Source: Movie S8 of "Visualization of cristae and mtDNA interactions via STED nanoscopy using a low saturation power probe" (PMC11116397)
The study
The authors made a photostable dye for the mitochondrial inner membrane, HBmito Crimson, and use it for live-cell STED super-resolution imaging of cristae (the folds of the inner membrane) together with mitochondrial DNA (mtDNA).

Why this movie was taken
It follows cristae and mtDNA in the same mitochondria during prolonged low-power STED imaging. No drug is mentioned for this movie. The cell line is not stated for it; COS7 cells are named for the paper's other live STED imaging. Single panel, two colours: magenta is HBmito Crimson (inner membrane, STED, deconvolved); green is SYBR Gold, a nucleic acid dye used to mark mtDNA (confocal, so less sharp). The printed clock, read as min:s, runs from 08:48 to 16:25, so the movie starts after more than 8 min on the clock. There are about 71 distinct images, roughly 6.5 s apart (estimated). Scale bar 1 µm.

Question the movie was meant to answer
Do the inner membrane and the mtDNA signal change in shape, arrangement or position as imaging continues, and if so, how and when?

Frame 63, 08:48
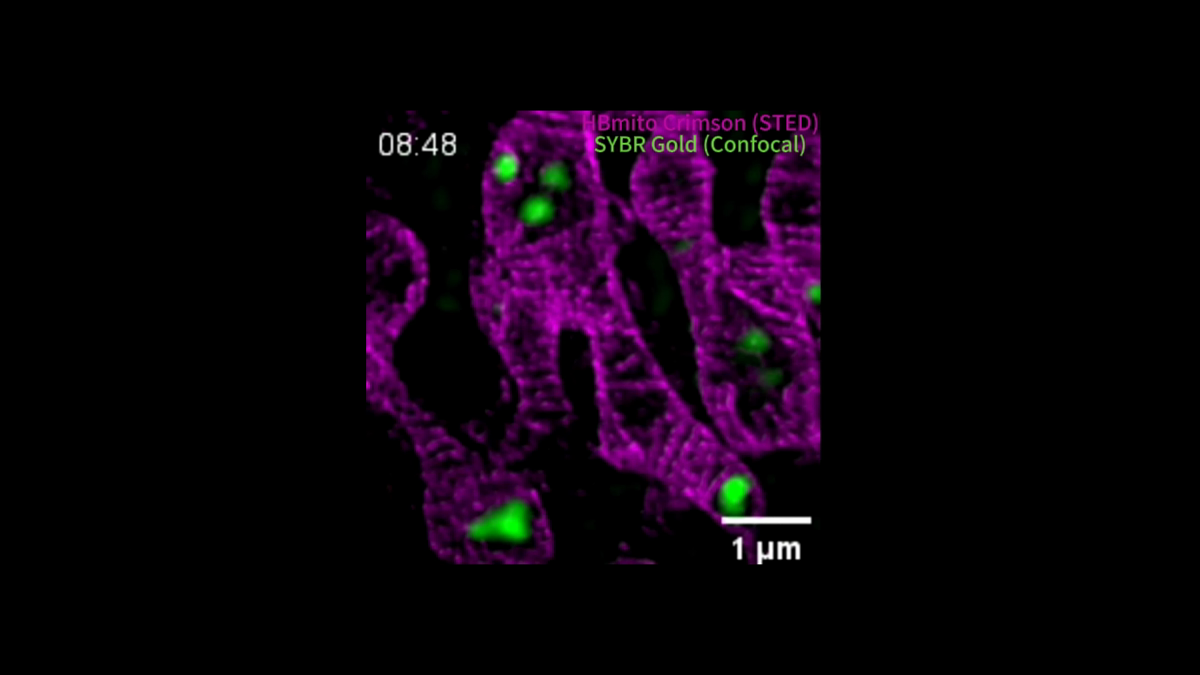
These are mitochondria in a live cell, each bounded by an inner membrane that folds inward as cristae, where the respiratory chain and ATP synthase sit. The matrix between the folds holds mtDNA, packed with proteins such as TFAM into nucleoids. Cristae normally remodel over seconds, shaped by MICOS, OPA1 and ATP synthase dimers, while nucleoids sit in gaps between them. The movie tests whether this arrangement holds as imaging continues; light-driven oxidative damage and dye load are possible stresses.

The inner membrane is still well folded: HBmito Crimson resolves closely stacked transverse cristae, clearest in the branch leading to the lower tip. Packing is uneven, though. One stretch of that branch has only a few cross-folds around open matrix, and some folds in the right-hand mitochondrion run lengthwise. Several mitochondria are about 1 µm or more across, wide for this organelle, so they may already be somewhat swollen or flattened after the earlier minutes on the clock.

SYBR Gold marks discrete mtDNA foci, several in crista-poor pockets, including three grouped in the upper mitochondrion. The large, angular focus at the lower-left end far exceeds a typical nucleoid of roughly 100 nm; confocal blur enlarges it, but it is probably a cluster.

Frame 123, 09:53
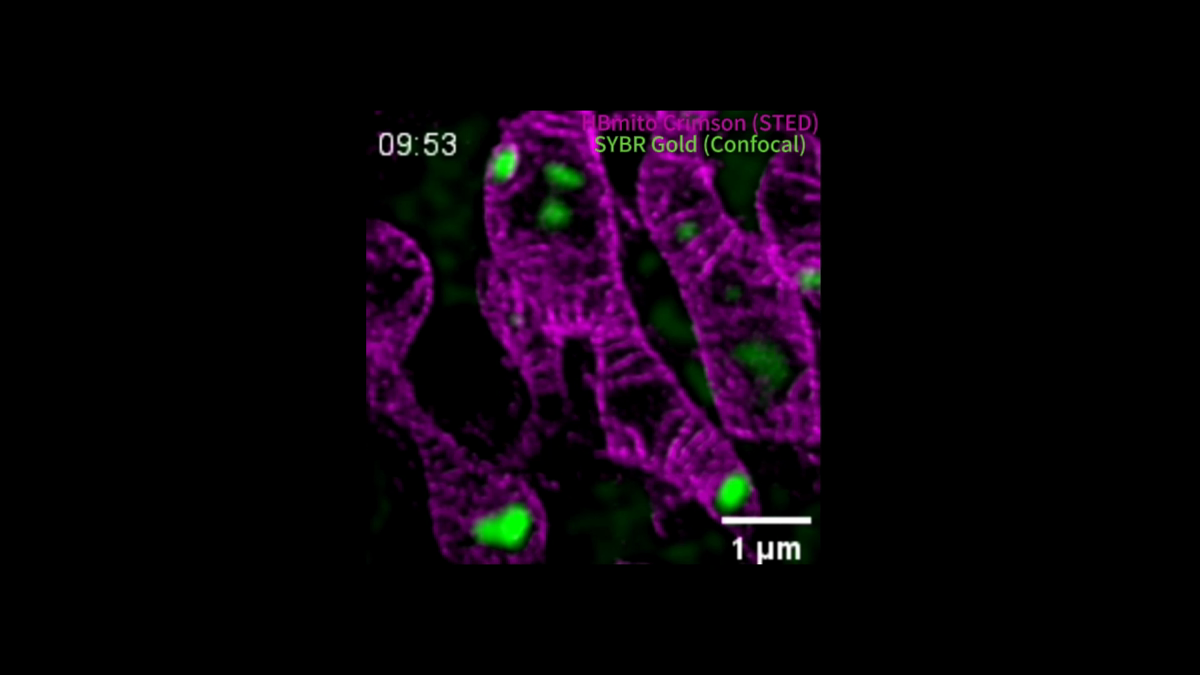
The nucleoids are mobile where the matrix is open and held where it is not. In the upper mitochondrion, the two inner mtDNA foci wander through the crista-poor pocket, coming together and separating repeatedly, so their contacts look transient rather than like fusion. The third, against the boundary membrane, barely moves; it may be tethered or confined by neighbouring folds. In the right-hand mitochondrion, the signal alternates between two or three dim foci and one broad patch, so this is probably a loose cluster that reshuffles or drifts through focus.

The inner membrane is reorganising without collapsing. Cristae thin out around the upper nucleoids and in the upper part of the right-hand mitochondrion, while the lower branch keeps a ladder of cross-folds beside its open matrix. The second, short branch of the fork, which has its own ladder of cristae, fades from its free end up by 09:53, either withdrawing or tilting out of focus. Mild matrix swelling may contribute. The brighter foci at 09:53 do not show added mtDNA, because the SYBR Gold background outside the mitochondria rises too.

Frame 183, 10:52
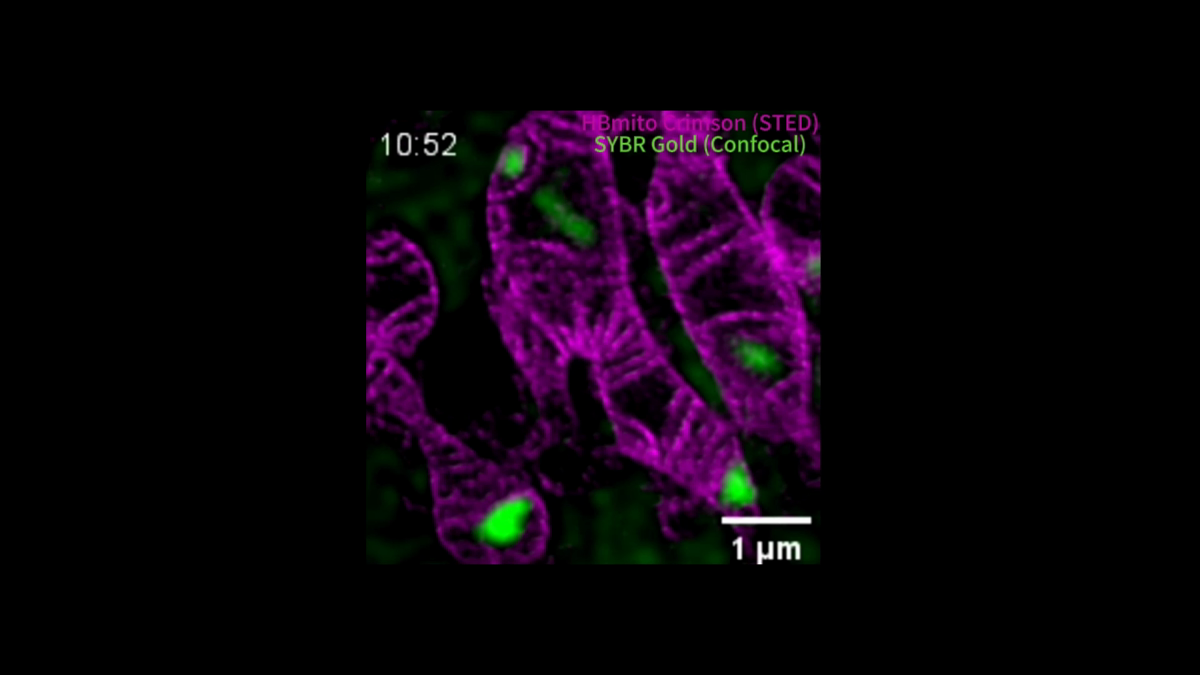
The mitochondria are sorting into crista-rich zones and open matrix pockets, with mobile mtDNA held in some of the pockets. In the right-hand mitochondrion, a dark pocket opens and persists between groups of cross-folds. By 10:52 a long crista spans nearly the full width between it and the nucleoid region below. Cristae have probably slid or merged rather than been lost, since neighbouring stacks stay sharp; mild matrix swelling could add to the opening.

The broad mtDNA patch below that crista separates into about three foci around 10:19, then gathers into one compact spot. This favours the cluster reading, though focus may add to the changes. The two inner foci of the upper mitochondrion keep shifting and now form one elongated signal, either aligned nucleoids or stretched DNA. The peripheral focus stays put with membrane curving around it, consistent with confinement.

The outlines are simplifying too. The fork's second branch shrinks from about 0.6 to 0.4 µm below the fork, leaving faint membrane strands. The left mitochondrion develops a crossed constriction below its rounded lobe, but no division is evident.

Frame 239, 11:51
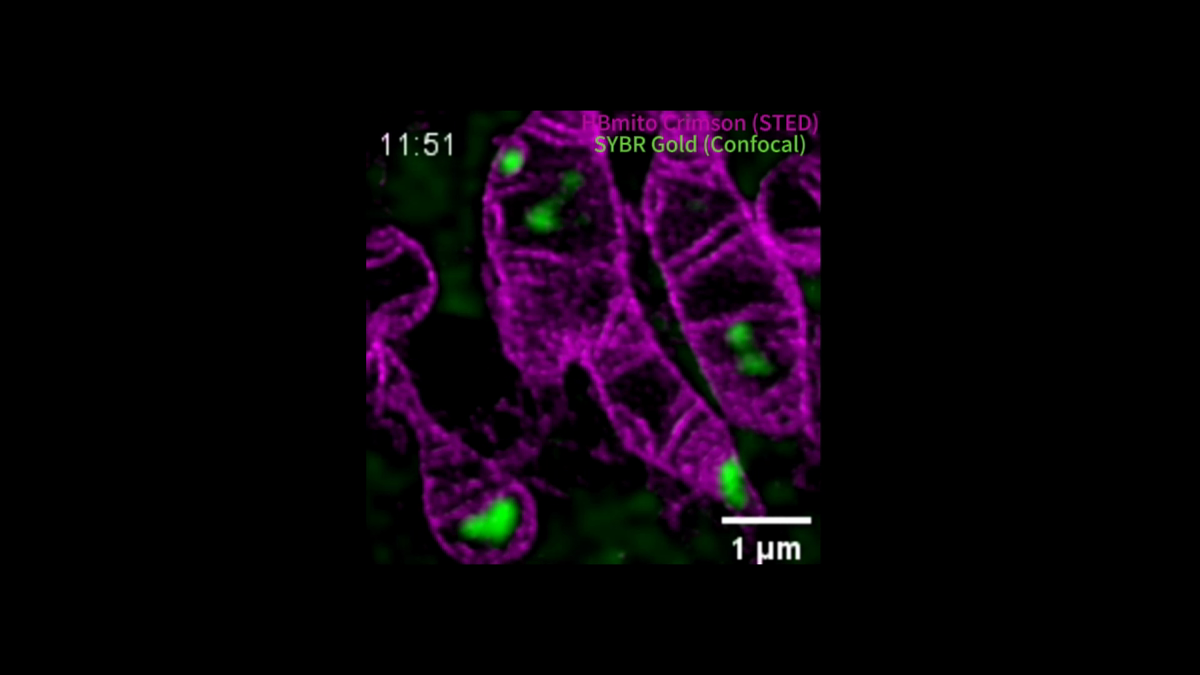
Mobile nucleoids keep regrouping within their own matrix pockets, while the cristae between pockets act as partial barriers. In the upper mitochondrion, the elongated mtDNA signal resolves into two foci by 10:59, which stand apart at 11:05, are bridged at 11:12, part again by 11:18 and are bridged again at 11:51. Aligned nucleoids therefore now explain it better than a single stretched DNA mass. In the right-hand mitochondrion, the compact spot splits into two foci by 11:05, spreads into an arc by 11:31 and is two foci again at 11:51, as expected for a loose cluster reshuffling, though rotation or focus could contribute. None is seen crossing into the empty pocket above.

Above that pocket, a pair of parallel cristae stays in place, so some folds are stable beside changing ones. The upper end beyond them has few folds and a faint, intermittent mtDNA focus. At the fork, the radiating cristae are orderly until about 11:31, then give way to grainy membrane and oblique folds by 11:51, probably by local remodelling or tilting. The second fork branch is down to a stump of about 0.2 µm, so the fork is becoming a single tapering end.

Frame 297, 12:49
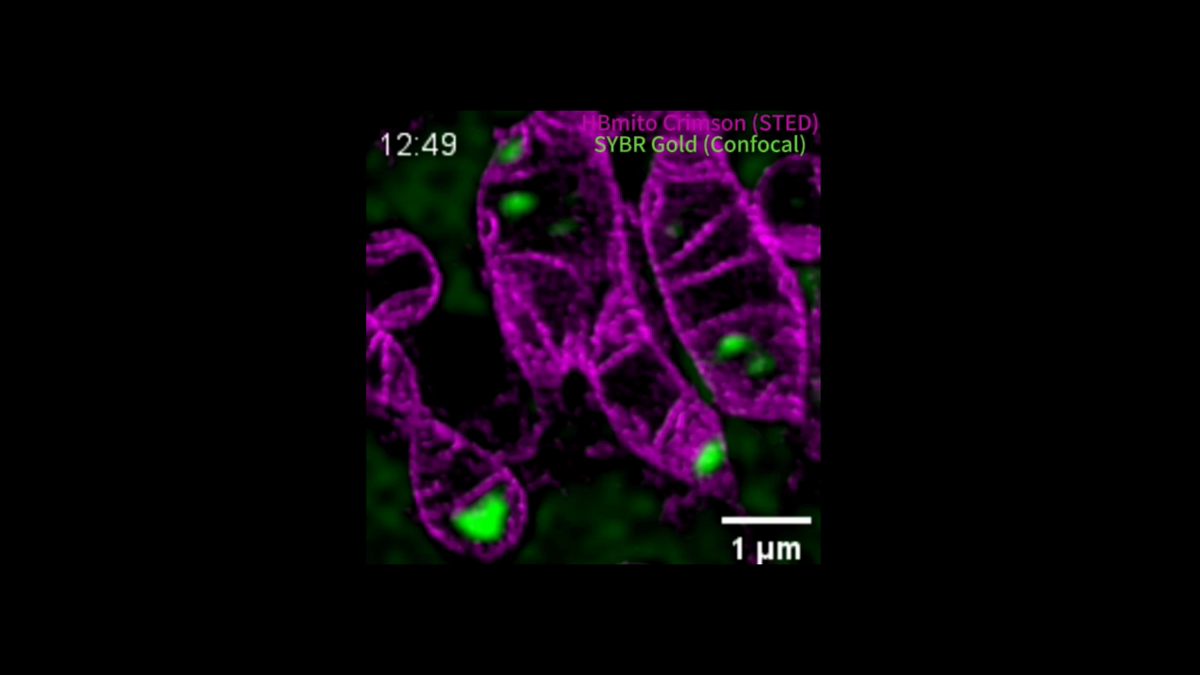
The cristae and the mitochondrial outline are now both moving, while each nucleoid stays in its own compartment. In the right-hand mitochondrion, the parallel cristae stay paired until about 12:17, then splay apart and open a wedge of matrix between them by 12:36. Both folds remain sharp and the pocket below shrinks, so they have probably pivoted or slid along the boundary membrane, redistributing matrix space rather than losing membrane.

The lower branch pulls in: its tip nucleoid shifts about 0.35 µm toward the fork, and the cross-folds beside it lose their parallel order, probably as the tip retracts. Thin, ragged membrane is left beyond the tip. At the fork, grainy membrane gives way at 12:49 to open matrix with oblique folds, which strengthens the case for remodelling there. The central and right-hand mitochondria have meanwhile drawn to within about 0.2 µm of each other, as expected if both are widening.

The right-hand mtDNA cluster spreads, then resolves into two foci again. The left mitochondrion narrows above its nucleoid-bearing end, but separation is not shown.

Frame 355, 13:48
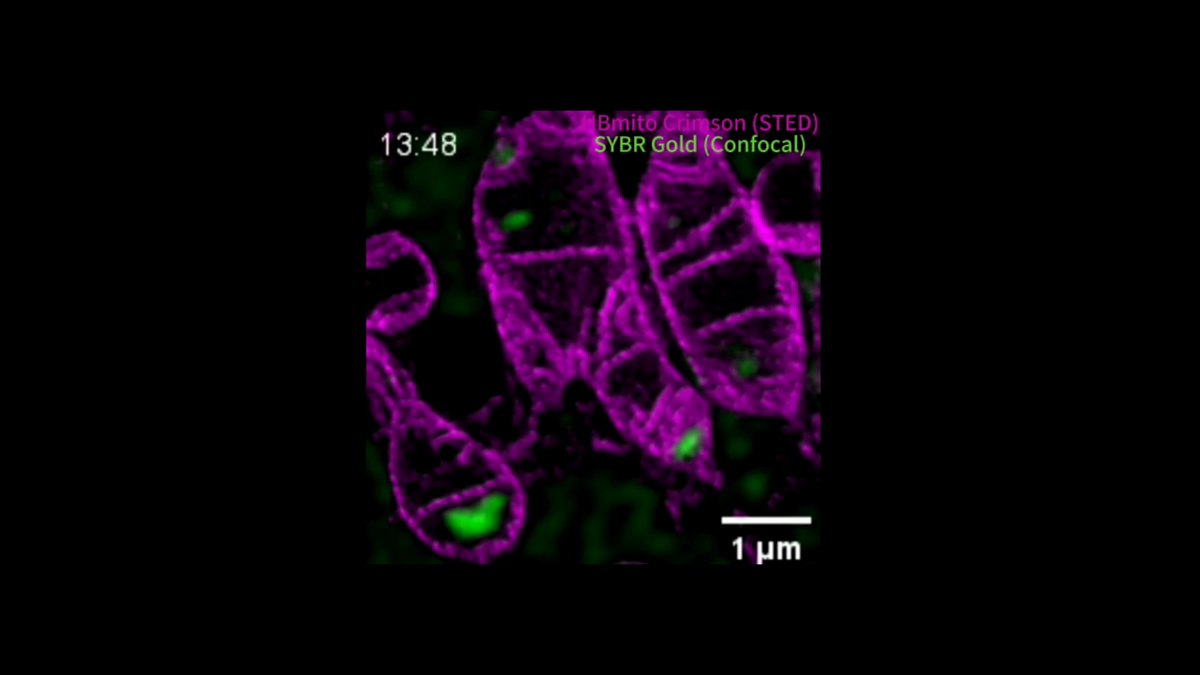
The inner membrane is tightening into fewer, straighter septa, so the matrix is divided more sharply. In the central mitochondrion, the arched crista below the upper nucleoids flattens by 13:29 into a crista spanning nearly the full width. Similar cross-folds sharpen above the right-hand mtDNA cluster and beside the lower-left one. Cristae probably slid, extended or fused, though tilt into focus could contribute.

Some earlier disorder reverses. The splayed right-hand cristae draw back toward parallel, and the retracting tip regains a closely packed stack by 13:16. Its nucleoid moves about 0.3 µm farther toward the fork as the open pocket shrinks, so the lost order there was temporary.

The mobile mtDNA foci keep merging and separating on their own side of these septa. By 13:48 both mobile groups show only one focus, but their brightness fell and recovered earlier, so movement out of focus fits better than DNA loss. In the left mitochondrion, the part just above the nucleoid-bearing end broadens, while the junction with the rounded lobe recedes to a narrow contact at the edge of view and the lobe's own boundary closes. A division at that junction is therefore possible, but its far side is not visible.

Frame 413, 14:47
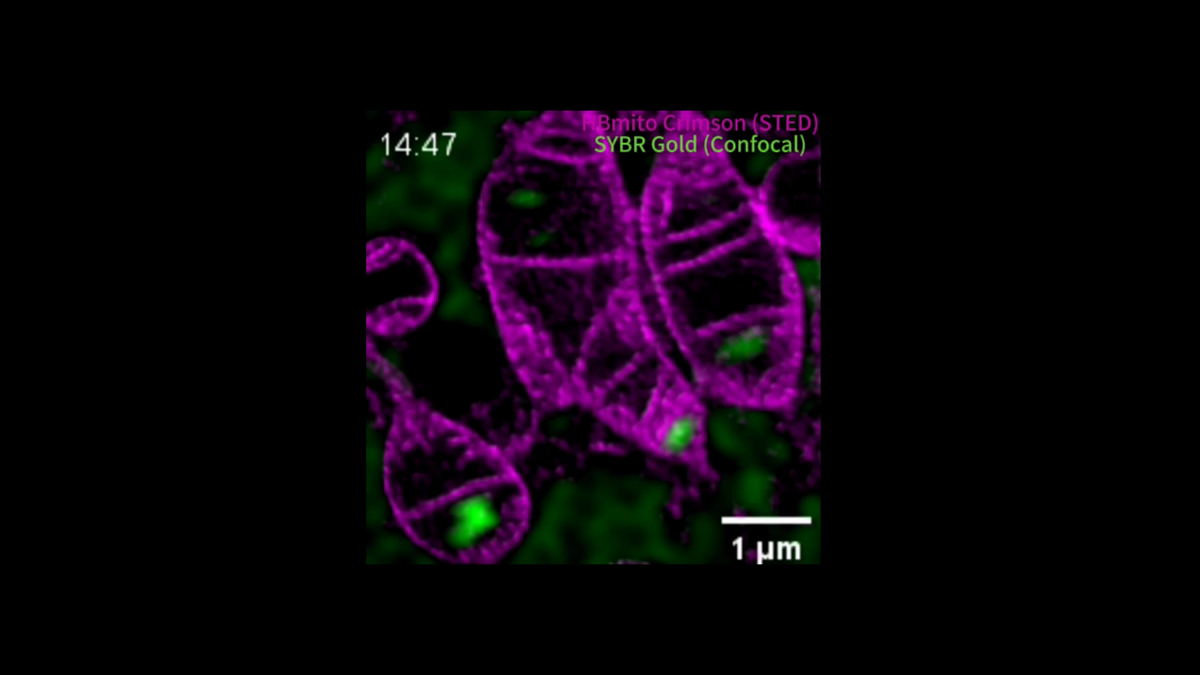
The septa now act as stable partitions while the mtDNA foci reshuffle between them. The crista spanning the upper mitochondrion holds its place and no focus is seen crossing it. The inner foci above it vanish at 13:55, return brightly by 14:01, then resolve into two, so they had almost certainly left the focal plane; DNA loss could not reverse that fast. The peripheral focus fades at its old site by about 14:01, and at 14:40 a faint focus lies nearby, in a narrow compartment closed off by cross-folds at the apex. It may be the same nucleoid, shifted as these folds formed. The large lower-left signal becomes compact, then two-lobed at 14:14, supporting a cluster.

Membrane remodelling is local. In the right-hand mitochondrion, the paired cristae become nearly parallel, and a small membrane loop appears beside the boundary by 14:14, perhaps a curled or tilted crista. At the fork, crisp nested folds at 13:55 turn grainy by 14:34, probably by tilting or disordering. The left mitochondrion's neck thins again and by 14:47 looks frayed, with SYBR Gold signal along it, but it still reaches the nucleoid-bearing part.

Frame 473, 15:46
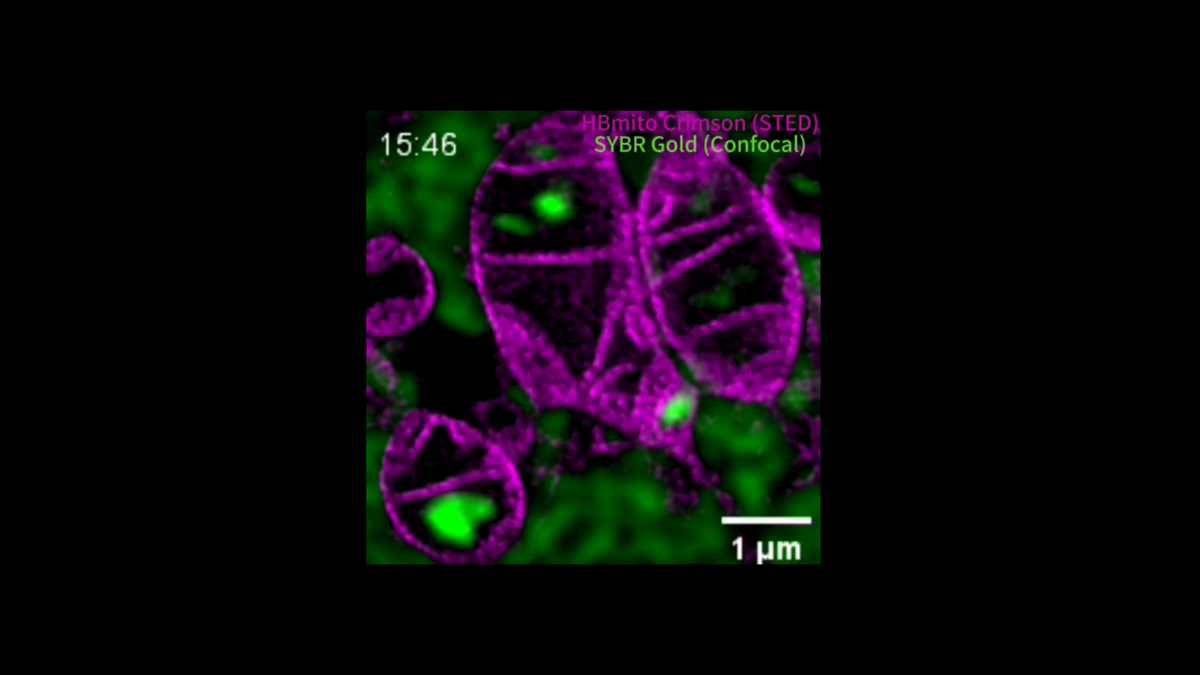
The nucleoid-bearing part of the left mitochondrion has probably split off. Its frayed neck breaks away just above it between about 15:06 and 15:20, and the freed end rounds into a closed oval with an arched crista by 15:26. A ragged membrane patch with SYBR Gold signal stays where the neck was, so this may be fission or breakdown of a damaged neck, and a link out of focus is not excluded. The mtDNA cluster stays in the rounded part, spreading along its septum and regathering.

The branch tip pulls in again: its nucleoid shifts about 0.3 µm toward the fork, mostly after 15:13. The fork's straight oblique folds crowd together and give way to curled, ring-like membrane by 15:46, probably cristae compressed or tilted by this shortening.

The upper septum still confines the reshuffling foci, and a separate focus brightens in the apical compartment above them at 15:33. In the right-hand mitochondrion, the lower focus weakens and disappears between 15:33 and 15:46, while faint signal appears from 15:39 in the pocket across the septum, empty until now. Passage around the septum's edge is possible, but focus changes could produce the same result.

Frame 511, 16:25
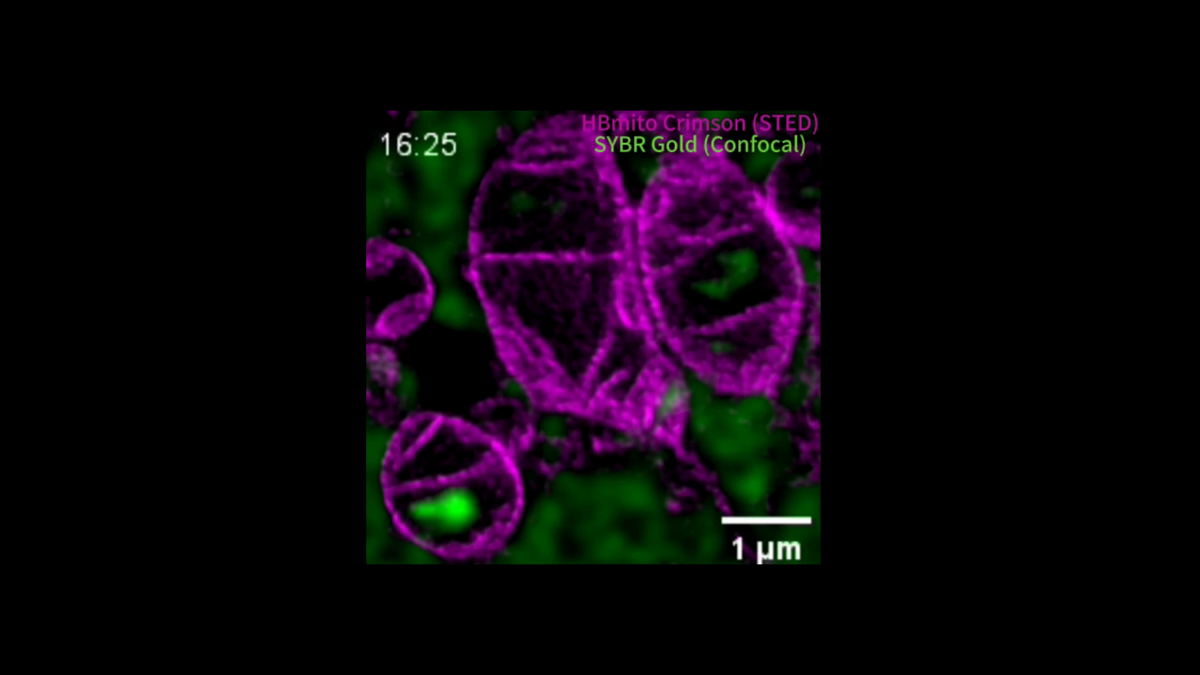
The compartments hold to the end of the movie, but mtDNA no longer respects all of them. In the right-hand mitochondrion, the pocket above the lower septum now carries signal in every image: two-lobed at 15:52, small foci at 15:59 and 16:05, brighter ones after 16:12 and a curved streak at 16:25. A focus below the septum is present at the same time at 15:52 and 16:18. Part of the cluster has therefore either passed around the septum or another nucleoid has come into focus; flicker of the lower focus alone does not explain this. The paired cristae above lose their sharp edges by 16:25 and the pocket widens, perhaps by tilting or disassembly.

At the fork, the lower curled membrane resolves into straight oblique folds by 15:59, so that disorder was reversible, but a narrow loop facing the right-hand mitochondrion persists and lengthens. The tip nucleoid barely moves but dims; focus, dye loss or looser packing could each contribute. The upper foci flicker and nearly vanish above an unchanged septum. The rounded left part stays apart and its arched crista becomes oblique. The central body now holds few folds below its septum, although septa and boundary membranes stay intact.

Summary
The inner membrane folds into cristae that carry respiratory machinery and partition the matrix, where nucleoids hold the mtDNA. At 08:48, cristae are mostly densely stacked. Cross-folds thin out around matrix pockets by 10:52, and by 14:47 a few long, straight septa divide largely open matrix. Some folds moved reversibly: the right-hand pair splayed at 12:36 and realigned later.

Mitochondria also rounded up and simplified. The upper one widened from about 1.3 to 1.7 µm, and the gap to its right-hand neighbour closed from about 0.7 µm to near contact by 13:42. One fork branch disappeared by about 12:30, the other shortened from 2.6 to about 1.2 µm, and the left mitochondrion lost its neck between 15:06 and 15:20, probably dividing. Swelling with cristae loss or consolidation is likely; my notes, comparing short intervals, give less weight to this cumulative change.

Nucleoids repeatedly clustered and separated, largely within pockets. From 15:39, however, a right-hand pocket that had stayed empty behind its septum carries mtDNA signal, so confinement is not absolute; entry from another focal plane remains possible.

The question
Yes, both change; the movie answers what happens clearly, but why only partly. Cristae go from dense stacks (08:48) through uneven spacing (10:52, 12:49) to sparse septa in rounded mitochondria (14:47, 16:25). The mtDNA signal changes shape and position throughout: the upper inner foci are separate at 08:48, elongated at 10:52, separate again at 12:49, and faint at 16:25. The tip nucleoid moves about 1.3 µm toward the fork as its branch shortens.

Fading does not establish mtDNA loss, because focus, dye and display can alter it. In the paper's Movie S1, under repeated STED with HBmito Crimson as the only named dye, elongated mitochondria also round up around a few straight septa by about 18 min, so SYBR Gold is probably not required. Deliberate photo-oxidation of sensitised HeLa cells likewise causes shortening, swelling and fusion of cristae (PMC10691360). Light damage is therefore a good candidate, but without an unilluminated control it cannot be separated from dye toxicity or spontaneous remodelling.

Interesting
1. Straight septa span the upper, right-hand and left mitochondria by 14:47. They could be fused or stretched cristae that limit matrix mixing, as lamellar cristae are thought to do (PMC9907107). Their presence is clear, but whether they seal is unknown. Photobleaching a matrix protein on one side, then 3D electron microscopy, would test this.

2. The right-hand pocket holds mtDNA signal from 15:39 to 16:25, at 15:52 and 16:18 together with a focus below the septum. Nucleoids may pass through gaps or around edges; I have low-to-moderate confidence. Fast volumetric imaging with labelled TFAM would separate passage from focal movement.

3. SYBR Gold signal outside the mitochondria rises between 08:48 and 16:25, unevenly from image to image, as the tip and some other mtDNA foci dim while the lower-left cluster stays bright. Dye redistribution, perhaps with falling membrane potential, could explain it, since depolarising cells before labelling raises non-mitochondrial SYBR Gold (PMC6143240); so could binding to cytosolic RNA. mtDNA release is possible, but no DNA is seen leaving a mitochondrion, so I have low confidence in it, and display scaling may contribute. Raw intensities, a potential dye, RNase controls and anti-DNA staining with an outer-membrane marker would help, alongside unilluminated cells.

